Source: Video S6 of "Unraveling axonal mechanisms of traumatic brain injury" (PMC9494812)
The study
The authors grow human neurons, differentiated from H9-derived neural stem cells, in microfluidic chambers where only axons cross a flow channel. A syringe pump draws medium across the axons to injure them mechanically, and the response is imaged live.

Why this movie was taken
It follows one axon through injury in two channels. mem-mCherry labels the axonal membrane; Fluo-4 AM reports calcium (more signal when calcium rises). Grayscale is inverted, so darker means more signal. The two panels show the same field; they are not labelled, and left mem-mCherry, right Fluo-4 is only presumed. Software outlines mark segments classed as normal shaft (blue) or swelling (red: width at least 1.5 times the axon's median in that frame). One frame per second per channel; clock 0 to 418 s. The standard protocol is 30 s at 10 µL/min, 90 s at 100 µL/min, a 10 s flow reversal, then low flow; exact switch times here are not stated. Scale bar 10 µm.

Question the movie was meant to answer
How do axon width and calcium signal behave over time and along the axon before, during and after injury, and how do they relate?

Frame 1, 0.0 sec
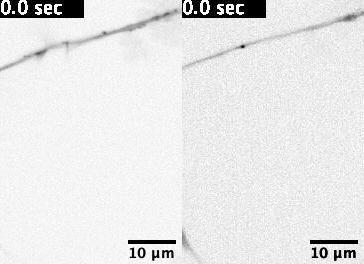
A single human axon lies nearly straight across the flow channel, still a continuous thin cable with low calcium along most of its shaft. Its plasma membrane encloses microtubules that carry cargo and bear load, braced by a cortical actin-spectrin lattice. In healthy axons generally, pumps and exchangers hold cytosolic calcium about ten-thousand-fold below the level outside, while ER and mitochondria buffer the rest. Medium drawn across the axon will exert drag, bending and stretching it. The experiment asks whether that load lets calcium in or releases it from stores, and whether calcium rises before, with or after local swelling, which in other injury models can follow cytoskeletal disruption and stalled transport.

Taking the left panel as mem-mCherry, the membrane is already uneven, with slight thickenings and short, fine side projections, probably filopodia or adhesions. Nothing is yet outlined, so these cannot be counted as classified swellings. Presumed Fluo-4 is faint along the shaft except for one compact spot and a broader, weaker patch farther along. The spot does not coincide with the nearby membrane thickening, and may be a local calcium store or dye trapped in an organelle. Calcium signal and width are therefore not strictly matched at baseline.

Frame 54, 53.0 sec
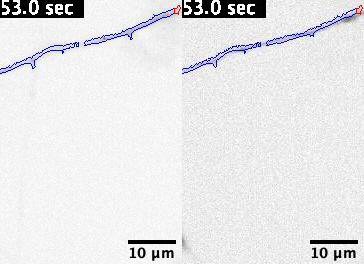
The axon is still holding its course under the early load, and there is no sustained shaft-wide rise in calcium or persistent swelling along it. What yields first is its surface. From the membrane thickening, the axon develops a fine strand on one side, only 2–3 µm long at about 10 s, reaching roughly 7 µm by 27–35 s and still present at 44 s, now much fainter. It is probably a membrane tether or a filopodium being drawn out by flow, since membrane is pulled away more easily than the microtubule core bends. The shaft now has a slightly sharper bend beside this point, suggesting drag is beginning to deflect it, though the flow step is not marked.

The compact Fluo-4 spot persists to about 47 s but is hard to pick out now, perhaps because of focus or the overlay. Swelling calls along the shaft were brief, and the lasting one sits at the field edge, where width is unreliable. The gap is probably lost segmentation of a faint, slightly defocused stretch, not a break.

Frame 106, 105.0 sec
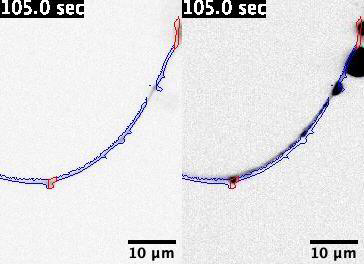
The axon gives way to drag first, thickens locally next, and its calcium rises last. Between 62 and 70 s it bows abruptly downstream, then deflects more slowly, by more than 20 µm in all. This fits the high-flow step, and requires stretch or slack drawn in from outside the field. From 76 s, thickenings at the low point are already classed as swelling, with outlines about twice as wide as the neighbouring shaft, while presumed Fluo-4 along the shaft is still low. Side spurs contribute to that width.

The membrane strand a few micrometres away, now ending in a small bead, hangs about 10 µm from the shaft until 85 s and is gone at 86 s, when a small Fluo-4 body close to the shaft may be its recoiling tip. At 87 s Fluo-4 jumps within one second along the lower limb, most strongly at the thickening; hotspots farther up follow by about 95 s and persist. Accumulated strain opening mechanosensitive channels or membrane pores could explain the delay, possibly amplified by voltage-gated entry or store release. Loss of the strand may have strained or torn the membrane there, but one event cannot show that.

The rest of the shaft hardly widens, so calcium precedes any general beading although it follows this local thickening. The intense teardrop, and the large round body that enters at the edge at 83 s, may be calcium-loaded beads or attached debris; the body has little matching mem-mCherry.

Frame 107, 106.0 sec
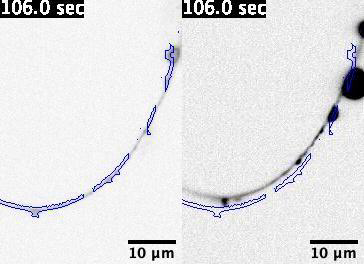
The axon slips abruptly, moving roughly 5–7 µm downstream in one second, much faster than the slow yielding just before. The calcium hotspots move with it and keep nearly the same spacing, so this segment mostly shifts as a unit rather than stretching much. An adhesion or length of slack outside the field has probably let go under steady drag, although a flow surge could do the same. Calcium stays raised along the shaft with no clear further jump.

The thin shaft bridges the gaps between outlines in both channels, so the axon is not severed. The swelling label disappears, but the side projection remains, so this is reclassification, not recovery. Presumed Fluo-4 lies about 3 µm upstream of the membrane, presumably because the axon moved between exposures, so local width–calcium pairing is unreliable here.

The teardrop and large round body travel with the axon, favouring beads or adherent material over passing debris.

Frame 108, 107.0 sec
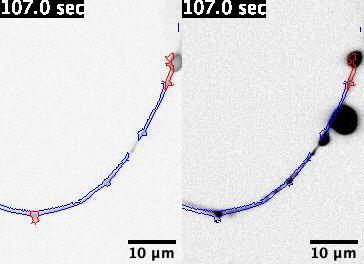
The axon's slip is already nearly spent: its membrane advances only about 1 µm at the low point of the bow. Presumed Fluo-4 moves farther, about 3 µm there and 6–8 µm along the upstream limb, mostly catching up with the earlier membrane position. With the channels realigned, calcium hotspots sit at three small membrane thickenings, including the side projection and the teardrop. Calcium and local shape therefore now correspond better than at baseline, although thicker volume alone also brightens Fluo-4. The projection's renewed swelling label adds no clear growth.

The spacing between hotspots shortens by roughly 5%, correcting my view that this segment moved as a unit; slack feeding in and elastic recoil would explain that, although motion between exposures could distort it.

The second round body entering at the edge has matching mem-mCherry, favouring a membrane-bound bead. The large body still has none and lies beside the shaft, so it is more likely attached material than an axonal swelling.

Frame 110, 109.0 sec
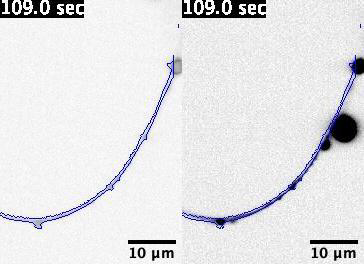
The axon is creeping downstream as tension again balances most of the drag. Its low point advances about 1.5 µm in two seconds, far slower than the slip, and settles into a smoother arc. Calcium-hotspot spacings change by only about 2%, within measuring error, so the shortening seen earlier is not continuing. A little more shaft is probably feeding in from outside the field.

Calcium stays raised along the shaft without a clear further jump, and no general beading follows. Two tiny neighbouring thickenings along the arc match Fluo-4 spots, but could be early varicosities or simply thicker cytoplasm holding more dye. The side projection persists although its swelling label disappears, so the label again reports threshold crossing, not recovery.

The teardrop now looks rounder and lies on the shaft's downstream side, about 1.5 µm from the nearest membrane thickening. This weakens my earlier match between the two: it may be a side bleb or adherent material rather than an in-line swelling.

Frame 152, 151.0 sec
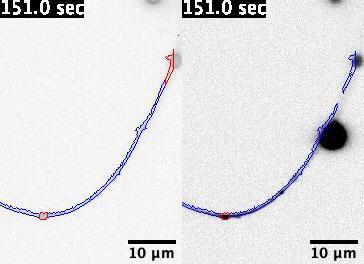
The axon stops yielding and begins drawing back. It bows about 1 µm farther by 116 s, then its low point retreats roughly 2 µm by 151 s. Spacing between its main thickenings hardly changes during that retreat, so slack is probably being taken up outside the field, by axonal tension or slightly weaker flow; local contraction is less likely.

The side projection condenses into a compact, in-line bead, classified as a swelling at each sampled time from 116 s and still calcium-rich. That is the clearest swelling–calcium match so far, but it reflects rounding more than growth. Elsewhere the shaft does not bead: Fluo-4 weakens, especially upstream, suggesting calcium extrusion, dye loss, bleaching or defocus. The edge bead loses Fluo-4 late, with only modest mem-mCherry fading, so leakage is possible.

By 116 s the large body slides about 4 µm along the axon and covers or merges with the teardrop, so its attachment is not fixed, as their joint travel had suggested.

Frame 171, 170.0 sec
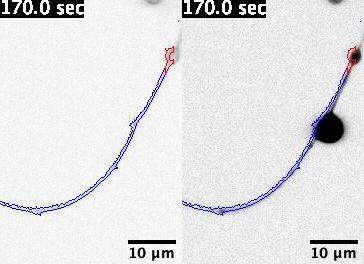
The axon keeps creeping back upstream but stays deeply bowed, so drag still dominates. Its low point retreats about 1 µm, mostly by 160 s. The upstream limb and attached large body move 1.5–2 µm, mainly after 164 s. Distance between the bead and the side projection near the body stays constant within error, so shaft is probably still being drawn back outside the field, or drag is easing, rather than this segment contracting. The axon makes no large swing back, so no flow reversal is evident yet.

The compact bead persists, but its swelling label comes and goes, suggesting its width hovers near threshold. Its Fluo-4 dips at 154 s, recovers, then weakens at 170 s; that is not yet secure evidence of calcium clearance. No new beading appears.

Correcting my last note, leakage from the edge bead is now unlikely: its Fluo-4 fades again and returns strongly by 164–170 s. The adjoining shaft fades and returns in both channels, pointing to focus changes rather than breakage, and these may also explain part of the earlier upstream calcium decline.

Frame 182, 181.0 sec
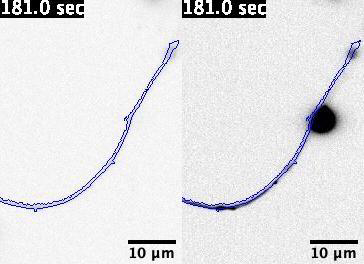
The axon keeps easing back upstream, with little sign so far that its local calcium load is clearing. The upstream limb and its attached body shift about 2 µm, mostly sideways to the shaft and slightly faster at the end, while the low point retreats only about 1 µm. Bead-to-projection spacing is unchanged, so this segment is swinging rather than shortening. If high flow began at 62–70 s and lasted the standard 90 s, the pump should have stepped down by now. Falling drag then fits, but the bow persists and no clear reversal swing appears.

The compact bead's weak Fluo-4 at 170 s was not clearance: by 172 s it is strong again and stays so, with a second spot about 3 µm upstream and another farther along the arc. The edge bead and upper shaft fade as these sharpen, implying a focus shift rather than calcium entry. The bead remains calcium-bright without a swelling label, whereas the side projection's label at 179 s is momentary. Local calcium and classified width remain poorly matched.

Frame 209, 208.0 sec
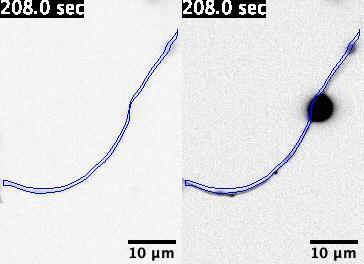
The axon recovers more of its position than before, as it springs back against weakening drag. From about 186 s its low point withdraws steadily, about 3.4 µm in all, then nearly stops after 204 s. The upstream limb and attached body follow by about 2.4 µm, largely after 199 s. A second structure with both signals, at the downstream edge, moves upstream by roughly 12 µm and slows at the same time. That favours easing flow over active contraction of this axon; compliance in the tubing could smooth a reversal into such a drift. Spacing between the calcium spots and body changes by less than 3%, so slack is again leaving outside the field.

Two spots along the arc stay calcium-bright, but the compact bead fades by 204–208 s. This could be local clearance or focus, since both channels dim at 204 s. The shaft remains connected despite its broken outlines then. Brief swelling labels at 186 s leave no persistent new beading.

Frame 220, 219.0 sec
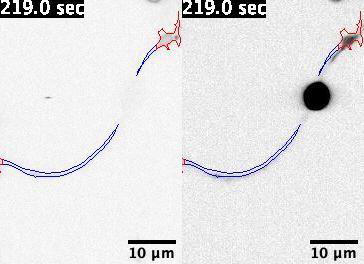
The axon resumes its recoil, faster than before: after staying nearly still until about 212 s, its low point withdraws roughly 3.5 µm by 219 s, and the attached body follows by about 2.7 µm. This is probably another drop in drag, or the start of reversed flow, letting axonal tension draw slack out of the field; the bow is still deep, so no full reversal swing is evident.

During the recoil both channels blur together, the shaft nearly vanishing at 214 s and returning by 217 s. That is lost focus, not membrane or calcium loss, perhaps from a pressure change. Though outlines stay broken beside the body, faint shaft in the gap and the limbs' joint movement argue against severing.

The arc's two discrete calcium spots, distinct until 212 s, do not return with the shaft, leaving weak, diffuse Fluo-4. Clearance is possible, but a new focal plane could hide them. The edge bead now appears larger and elongated in both channels; its ragged, intermittent swelling label cannot establish growth.

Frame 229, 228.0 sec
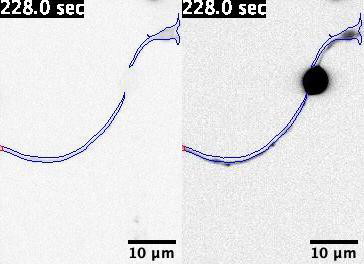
The axon keeps recoiling against low or falling drag, and its local calcium load has not cleared everywhere. Its low point withdraws about 3 µm and the attached body about 3.3 µm, at a fairly even pace slower than the previous recoil. The bow hardly flattens, because the visible shaft on both sides of it moves upstream too. The limb above the body now curves over, and the body lies roughly 1.5 µm nearer the edge bead, suggesting that tension there has eased and slack is gathering locally as well as leaving the field.

Correcting my last note, the arc's two calcium spots do return, sharply at 222 s and again at 228 s with unchanged spacing, so their disappearance was defocus rather than clearance. The compact bead, about 3 µm beyond the nearer spot, does not return with them and leaves no bump in the membrane outline. Local clearance is possible there, but so is the bead lying out of focus.

At 225–226 s the mem-mCherry outline runs unbroken past the body, strengthening the case for an unsevered axon with material attached alongside. The edge bead stays calcium-bright but loses its swelling label, and no new beading appears.

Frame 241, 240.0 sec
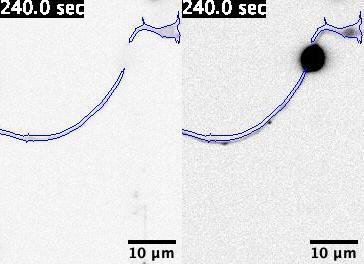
The axon recoils in two stages. It withdraws evenly, almost stalls at 234–236 s, then moves faster, its low point covering nearly 3 µm of a total 4.6 µm in the last four seconds. Faint mem-mCherry specks downstream drift upstream by a similar or slightly larger amount, so falling or reversed drag remains more likely than contraction within this axon.

The attached body retreats about 4.7 µm but the edge bead hardly moves. The shaft between them folds into a tight arch, and their straight-line separation falls by about a quarter, from roughly 12 to 9 µm. Slack is therefore gathering there rather than all leaving the field, probably because the shaft beyond the bead is held or shifts little.

The two calcium spots dim with focus, then return by 238 s with unchanged spacing, so neither shortening of that stretch nor clearance is evident. At 238 s the outline again runs unbroken past the body. The swelling called there is probably spurious, since the focused shaft elsewhere looks thinner and lowers the median.

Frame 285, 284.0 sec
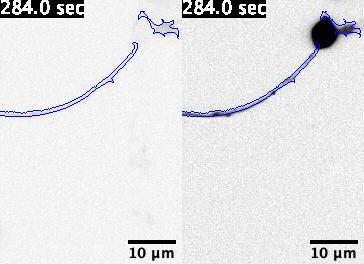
The axon keeps recoiling while slack piles up behind a nearly fixed point. Its low point withdraws about 3.5 µm by 255 s, stalls until about 269 s, then gains nearly 2 µm by 277 s and stops. The edge bead scarcely moves, so the attached body closes from roughly 9.5 to 4.5 µm from it, and the shaft between them becomes a sharper fold. That supports a held or compliant region beyond the bead. Spot-to-spot and spot-to-body distances are unchanged, arguing against contraction of the arc.

Downstream mem-mCherry specks drift about 9–10 µm upstream, continuing through the stall, so flow alone may not set this axon's pace; tension or anchorage probably also does.

The two calcium spots blur out at 262–269 s, then return. The compact bead, weak or missing since about 204 s while the spot 3 µm from it remained visible, reappears beside that spot by about 283 s. Turning of the axon or a focus change could have hidden it; a fall and renewed rise in local calcium cannot be excluded. A small side spur visible from 255 s carries little focal Fluo-4 and is never classified as swelling; the brief swelling calls elsewhere arise at outline ends or during defocus, leaving no persistent new beading along the arc.

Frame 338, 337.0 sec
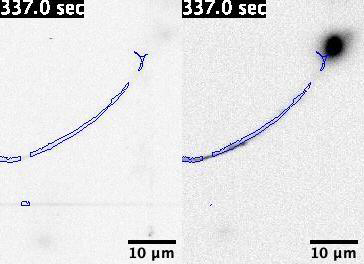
The axon's long recoil ends abruptly as a body pulls its far limb downstream and taut. At 293 s that limb is caught mid-jump: mem-mCherry already lies roughly 4–5 µm from Fluo-4 there, while the large attached body has barely moved. From 294 s a body with both signals hangs on the limb's downstream side at the field edge, and by 302 s the bow has become a nearly straight slant. Downstream specks stay put at first, favouring a point load from this body, or slack released beyond the edge, over a general flow surge. The body was carried in rather than formed here, so its swelling labels do not record axonal beading. It may be a cell fragment snagged on the axon.

The body then comes away. It still touches the shaft at 323 s, a faint gap separates them by 325 s, and by 334–335 s it lies about 8–11 µm farther downstream before leaving focus. A faint shaft spans the place it left and sharpens by 335 s, so the axon was not severed. The limb does not spring back far: its edge end stays within about 1–2 µm, while the shaft nearer the middle keeps creeping downstream, leaving a shallow bow, perhaps under renewed drag.

Calcium spots survive the jump. Their later fading alternates between limbs with focus, so neither clearance nor fresh entry is shown. Ragged swelling labels beside the large body are probably threshold artefacts.

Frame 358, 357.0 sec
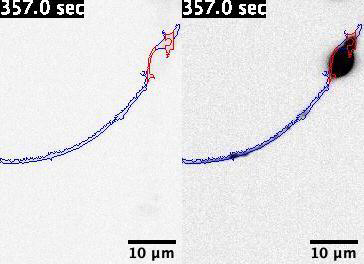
The axon is bowing downstream again, under a modest load taken up mostly by its upper limb. From 337 s the attached body drifts about 3.5 µm downstream and the neighbouring shaft deflects about 3 µm. The low point dips by only 1–2 µm around 344–347 s and is nearly back by 354 s. A faint mem-mCherry smudge below drifts several micrometres the same way, favouring renewed low forward flow over slack released only in this axon. The edge bead moves much less, so that end still looks held.

At 347 s much of the shaft fades in both channels, then returns by 350 s as an unbroken outline, so it lost focus rather than severed. The calcium spots reappear with roughly unchanged spacing, and in its sharpest frames the compact bead's Fluo-4 is close to its strength about 200 s earlier. Calcium there has not cleared, yet its swelling label shows only briefly, at 348–349 and 353 s.

The stretch beside the body keeps its intermittent swelling label, which becomes nearly continuous from 347 s, but it looks little wider than the rest; spurs or blur probably trigger the label. The body's glow overlaps it, so pairing width with Fluo-4 there would exaggerate their link.

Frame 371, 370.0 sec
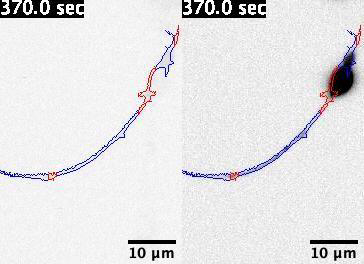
The axon is being carried downstream almost as a unit, and the end that had looked held now gives way too. From 357 s, its compact bead, the attached body and the edge bead all move roughly 4 µm, at a fairly steady 0.3 µm/s, while more shaft enters beyond the edge bead. The far end of the arc shifts only about 2.5 µm, so the bow deepens. Distances between markers change by only a few per cent, so slack feeding in under renewed low flow explains this better than stretch of this segment.

The compact bead's swelling label flickers on at 358, 361, 366 and 370 s without clear growth. Its Fluo-4, and its neighbour's, drops within about 3 s around 360 s; it is weaker at 370 s, when labelled, than at 357 s, when it was not, so local calcium and classified width again disagree. A drop that fast along the arc is probably mostly focus rather than bleaching, though clearance is possible. Meanwhile the visibly wider edge bead is outlined as normal shaft at 370 s. The outline gap at 359 s still contains shaft and closes by 361 s, so the axon is not severed.

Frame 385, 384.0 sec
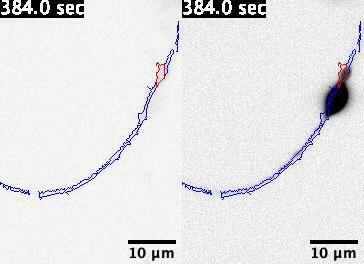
The axon continues to yield to renewed drag, slowly at first and then in a small slip. Its low point and attached body descend about 4 µm, at mostly 0.2–0.4 µm/s until 382 s, then over 1 µm by 384 s. The surge probably reflects slack or an adhesion releasing beyond the edge, though a flow fluctuation is possible. More shaft enters beyond the edge bead and the far limb drops less, so the bow deepens. The kink beside the body straightens, suggesting that remaining slack there is taken up, while spur-to-body spacing stays within a few per cent, arguing against much stretch.

The edge bead gains a swelling label by 384 s although its Fluo-4 is weaker than when it was classed as normal shaft at 370 s; the compact bead's label still flickers. Neither shows clear growth, and defocus or motion between exposures (shaft Fluo-4 lies slightly upstream of the outline) could explain the dimming. The new outline gap near the compact bead probably reflects lost segmentation, since the shaft on both sides stays aligned, but continuity there needs confirmation.

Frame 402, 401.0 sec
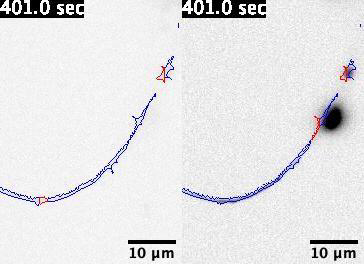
The axon yields mainly in one local step just below the edge bead, which holds its place again after its earlier release. Between 384 and 387 s the attached body drops about 2.5 µm, widening its distance from that bead from 5–6 to roughly 9 µm. It then creeps, reaching about 10 µm by 401 s, while the low point descends only 1–1.5 µm in all. The body also comes roughly 2 µm nearer the compact bead, so it probably slid along the shaft. Bead-to-bead span grows around 10–15%, so hidden slack unfolding or local stretch must contribute. My last note was therefore too quick to call the remaining slack taken up.

The outline gap near the low point closes by 387 s, confirming continuity there. The gap above the body opens and closes, favouring lost segmentation over severing. No fresh calcium rise accompanies the step, and the edge bead's Fluo-4 weakens by 401 s, perhaps through defocus. Swelling labels then differ between the two channels, so they show no new beading.

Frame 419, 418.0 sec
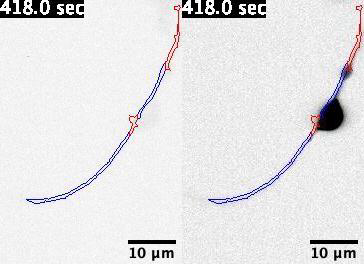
The axon has reached a near-standstill: still bowed, its tension roughly balances the remaining drag. From 401 to 418 s its low point, attached body and edge bead stay within about 1 µm, and body and bead remain about 10 µm apart, so the last local step neither progresses nor recoils.

What changes is mostly focus. The upper limb blurs out of outline from 404 s, then returns at 418 s as one unbroken shaft past the body to the edge, confirming that the gap was not a severing. The body and edge bead sharpen then, while the compact bead's Fluo-4 and the far limb fade, so neither calcium entry nor clearance is shown. The long stretch newly labelled swelling beyond the edge bead looks thin, and is probably a threshold effect as focus lowers the median width.

Overall, this axon bent first, calcium rose within tens of seconds, and widespread beading never followed. Calcium and classified width matched only intermittently, so high calcium alone did not predict swelling here; later swelling remains possible.

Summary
An axon resists drag through tension in its cytoskeleton and anchorage outside the field, while pumps normally keep its cytosolic calcium low. At 0 s this axon was nearly straight, with weak presumed Fluo-4 apart from a compact spot and a fainter patch. It bowed abruptly at 62–70 s, probably at the high-flow step, and deflected more than 20 µm. Thickenings at its low point were classed as swelling from 76 s. Presumed Fluo-4 stayed low to 86 s, then jumped within one second at 87 s, strongest at that site. After a slip of about 6 µm at 105–106 s the axon crept, and by 116 s a side projection had condensed into a calcium-rich bead. From about 120 to 284 s it recoiled slowly, in steps, with slack folding near the edge bead. At 293–302 s it was pulled taut as a second body hung on its far limb; that body came away from about 325 s. The axon bowed again under probable renewed flow, and came nearly to rest by 418 s. It was not visibly severed and never beaded widely.

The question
The movie answers partly. Before injury (0 s), membrane thickenings and the calcium spot did not coincide. During probable high flow the order was bending (62–70 s), local swelling labels (from 76 s), then calcium (87 s), while most of the shaft hardly widened. So calcium did not start the local thickening, although it preceded the compact bead. Calcium was patchy, with hotspots on small thickenings. The bead was both calcium-rich and labelled for most of 115–155 s; from then to 200 s it was rarely labelled, though its Fluo-4 was only slightly weaker. Fluo-4 at the bead was weak from about 204 to 280 s while a neighbouring spot persisted, strong again at 349–358 s, then faded. Late clearance is undecided because focus often dims both channels. The label also differs between the two panels in many frames. Thickness, moving outlines and one axon limit any correlation.

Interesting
1. Calcium lagged the bend by about 17–25 s, then rose abruptly one second after a 10 µm membrane strand near the brightest site disappeared. Strain reaching a threshold, membrane tearing, or a wave from outside the field could explain this. The order is fairly secure; the link to the strand is a guess. In other cultured neurons, fluid puffing can induce varicosities within 5 s (PMC8785443), so delayed calcium and little beading here may reflect a different load. Calcium-free medium, channel blockers, store depletion and a wider field would separate the causes.

2. A large, intensely Fluo-4-bright body with little mem-mCherry slid along the shaft (by 116 s, again around 384–401 s) and looked teardrop-shaped at 418 s. It may be an unlabelled cell fragment adhering and acting as a point load; an axonal bleb is less likely. Moderate confidence. A second membrane dye, a viability dye and electron microscopy could identify it.

3. The axon yielded and recoiled in jumps (105–106, 236–240, 384–387 s) while marker spacings usually changed little. This suggests adhesions or slack releasing, with local shaft strain smaller than the deflection implies. The 293 s jump instead coincides with a body loading the limb, so passing or snagged material adds to fluid drag. Moderate confidence, since flow is unrecorded. Tracer beads, a flow sensor, whole-axon imaging and altered adhesion would test it.

